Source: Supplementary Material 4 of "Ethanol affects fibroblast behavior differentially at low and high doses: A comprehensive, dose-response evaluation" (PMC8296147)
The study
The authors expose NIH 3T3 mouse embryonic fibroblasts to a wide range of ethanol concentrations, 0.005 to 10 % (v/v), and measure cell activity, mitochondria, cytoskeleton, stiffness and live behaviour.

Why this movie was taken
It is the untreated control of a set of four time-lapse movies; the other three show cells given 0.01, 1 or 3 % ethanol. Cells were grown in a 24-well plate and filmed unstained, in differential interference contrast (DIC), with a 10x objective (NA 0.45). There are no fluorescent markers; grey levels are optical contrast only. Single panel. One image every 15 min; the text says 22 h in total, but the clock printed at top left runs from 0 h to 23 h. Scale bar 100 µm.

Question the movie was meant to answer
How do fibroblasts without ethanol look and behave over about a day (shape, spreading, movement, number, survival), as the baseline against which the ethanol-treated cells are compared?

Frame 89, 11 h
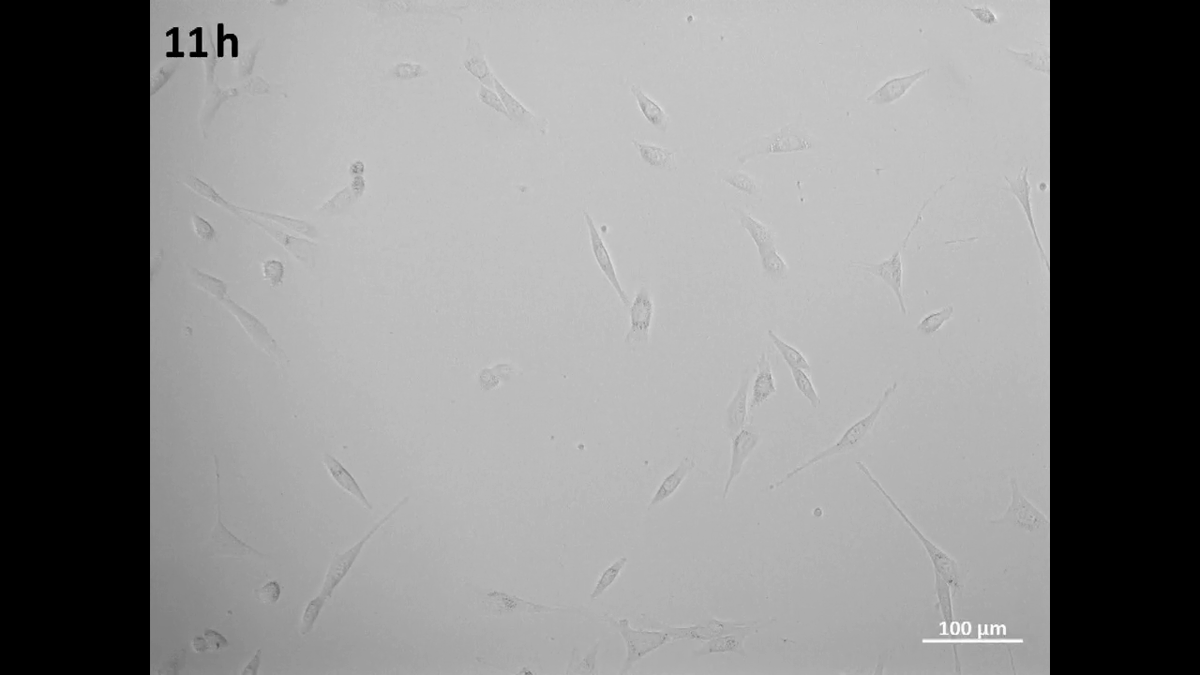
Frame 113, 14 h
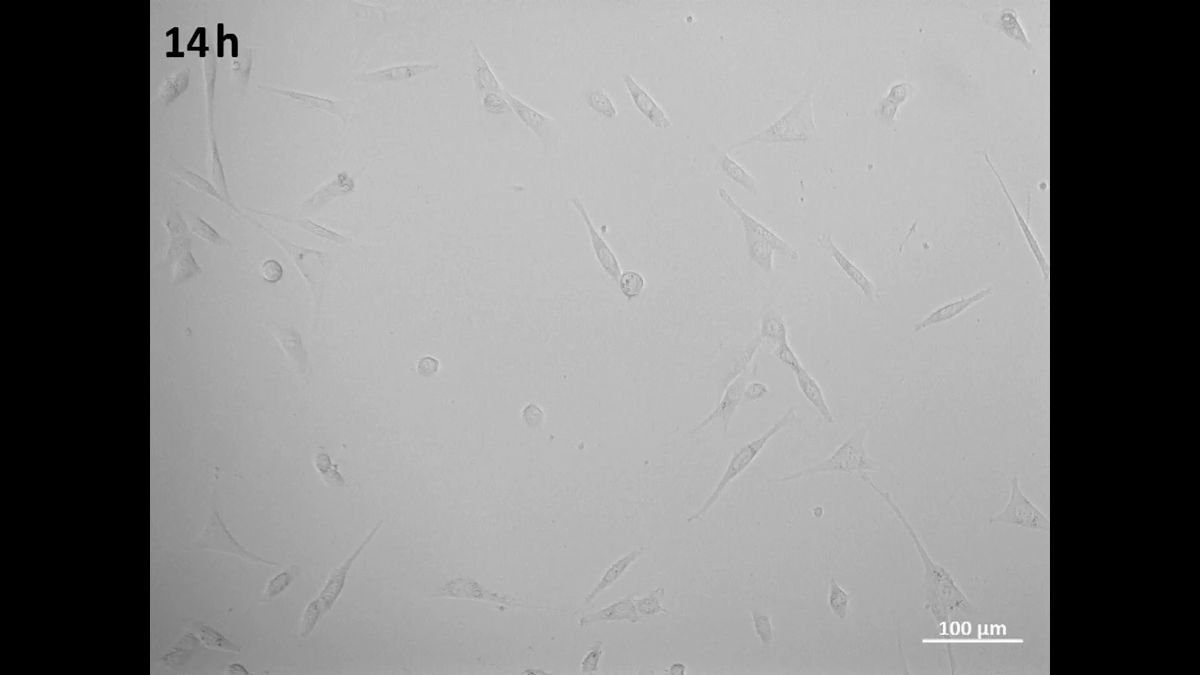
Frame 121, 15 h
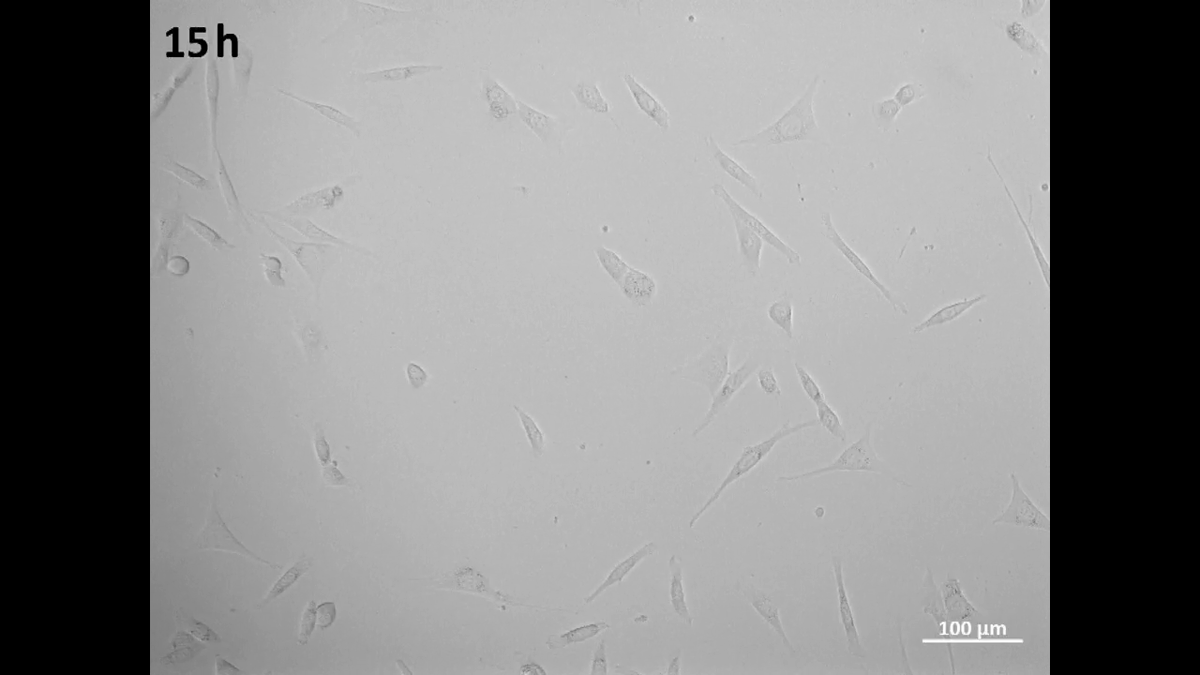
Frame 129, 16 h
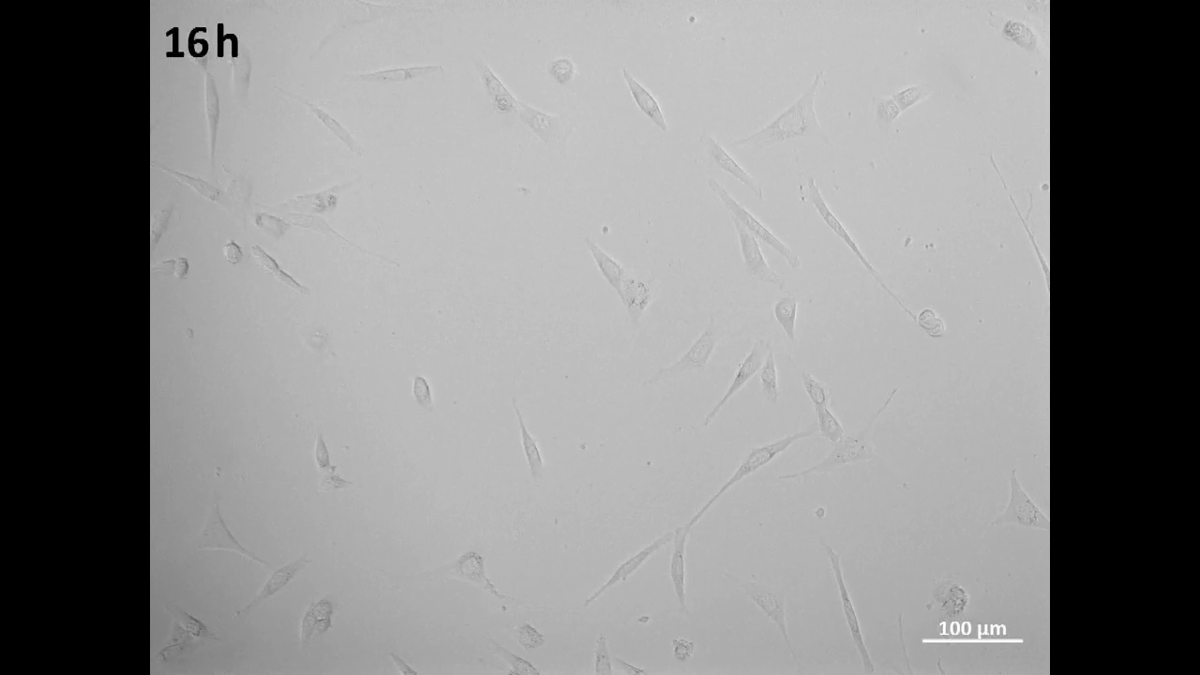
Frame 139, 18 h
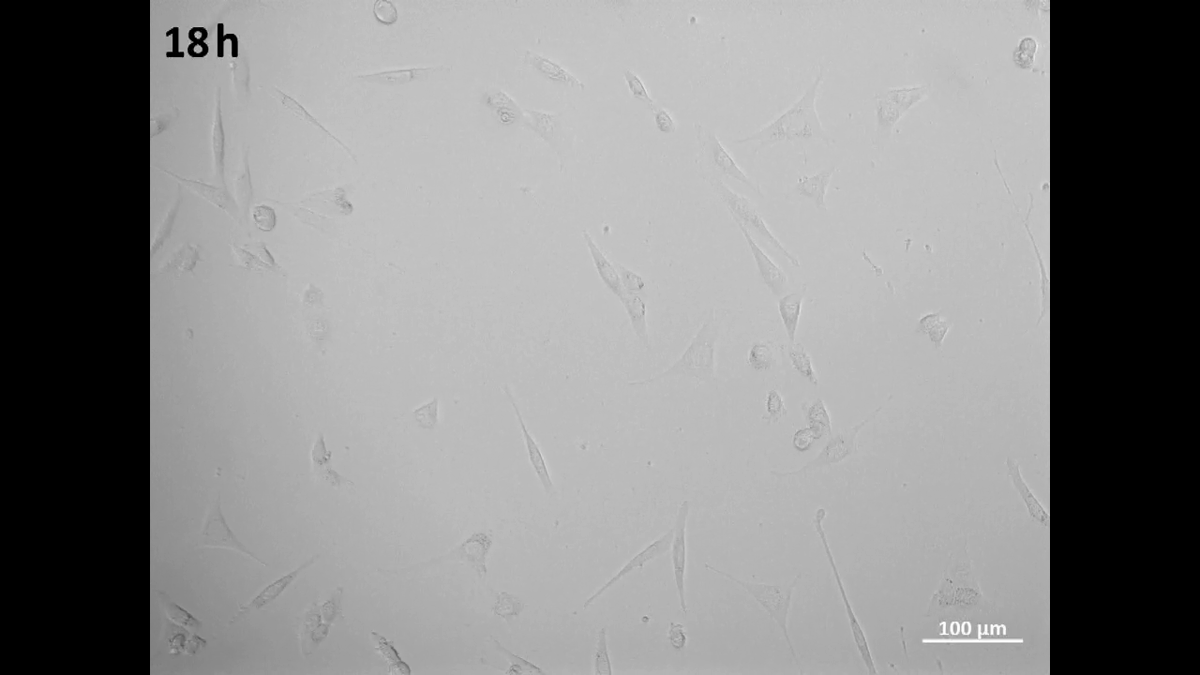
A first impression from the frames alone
Separated sisters lose and regain spread shape almost together, hours after dividing. Seen: the two daughters of the division near 11 h flatten and move apart to about 100 µm, both are rounded at 112-117, and both are lengthening again by 121. Inference: loss of spreading in step without contact could reflect an inherited common state, such as matched timing of adhesion protein synthesis or early G1 contractility. A change in the medium or temperature is less likely because many nearby cells stay spread. The notes describe the reversal but not the sister synchrony.

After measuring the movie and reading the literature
Sister fibroblasts became compact together only once
Two separated sister cells did become compact at about the same time once, but they stretched out again over an hour apart and then behaved differently, so a chance overlap of ordinary shape changes fits best, although one pair cannot prove it.

The decisive control, unrelated daughters of the same age, could not be run: too few pairs separate cleanly. One test also runs against my reading: by a strict count, rounding onsets coincide within two images in only 6 of 1865 control pair-windows and 0 of 892 in mmc5, so the matched onset is unusual for arbitrary cells.

The cells are real sisters. The mother rounds at frames 79-81 and cleaves at 83; the daughters flatten side by side and part at 101. They move to about 110 µm apart, and both draw in at 109-113 and are compact at 115 (aspect ratio 1.07 and 1.15). The first reader was right about this.

The joint recovery is not there. The right sister is drawn out by 119 (2.15), whereas the left is compact at 121 (1.19) and first exceeds 1.5 at 127. With every image stored twice, the lag is about 75 minutes. The right then remains a spindle while the left, alone, rounds near 131, 159 and 174. Their aspect ratios correlate at -0.39 in the window and -0.28 overall, inside the spread of arbitrary pairs.

I therefore favour independent contraction and respreading, overlapping once. Given four left-hand episodes in 39 images, a single right-hand onset would fall within two images of one of them about half the time (inference). Rounding without division is seen in other control and 0.01 % ethanol cells.

Of four separated pairs followed, one shows matched onset and none matched recovery. One control pair is discordant, another elongates without rounding. In the mmc5 pair both sisters shorten after parting, but about three images apart and without rounding, which leaves room for a loose, age-related retraction. A sharpness step at frame 107 precedes the event, but neighbours do not round.

Fig. 4c and d show this lineage at 12 and 18 h, missing the event; Fig. 5 quantifies rounding only with ethanol. The nearest paper opened, PMC9413677, reports sister fibroblasts alike in division timing and fate, but not shape over time. Seven searches found no report of separated sisters re-rounding in step, and this movie establishes no more than one matched onset. Adhesion synthesis and early-G1 contractility were not measured.

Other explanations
1) Inherited common state with matched timing. For: true sisters, matched onset, no contact, rare match for arbitrary tracks. Against: recovery 75 min apart, later opposite behaviour, no positive shape correlation, no repeat in 3 other pairs: control pair dividing at 133-135 has a rounded lower sister at 143-153 while the upper stays tapered. About 0.1.
2) Common post-mitotic programme of retraction and repolarisation on separating, loosely matched by age. For: retraction follows separation; in the mmc5 pair both sisters also shorten after parting, the upper at 145-149 (AR 1.34-1.39), the lower at 151-155 (AR 1.18-1.5), staggered by about three images and triangular or faint, not round. Against: control pair dividing at 147-151 (x 223, y 537) separates and elongates without rounding by 179. About 0.15. Not separable from rival 1 without age-matched non-sisters.
3) Shared disturbance at frame 107 (refocus, stage or light). For: sharpness step one to three images before rounding. Against: only 1-2 round objects of about 31 at 107-113; neighbours stay spread. About 0.05.
4) Mistaken identity: excluded by continuous view.

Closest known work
Nearest: PMC9413677 (opened in part), human dermal fibroblasts by single-cell tracking. Same: fibroblast sisters resemble each other, notably in division timing and fate; circularity considered. Differs: shape was measured at one time (day 3.5), so no shape timing in sisters. Left as new: only one matched rounding onset in one pair, not shown to exceed chance. PMC10165398 (opened in part): interphase rounding by partial loss of adhesion and actomyosin remodelling; enzyme-induced, no sisters. PMC6299096 (abstract only): sister fate correlation in colon cancer cells, not shape. PMC7614879 (abstract only): respreading at mitotic exit under oncogenic Ras, not late re-rounding.

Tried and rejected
Synchrony by log-AR and circularity correlation (not positive in the claimed window). Field-wide rounding after the frame-107 step (none). Drift (zero shift at the steps tested). Joint-roundness rate as the chance rate: too generous, so onset coincidence was run as well and came out rarer. Automated tracking of other pairs failed for several because touching cells merged; two control pairs were judged by eye, the mmc5 pair by eye and by measurement. First crops missed the cells. Not run: age-matched non-sister daughters.

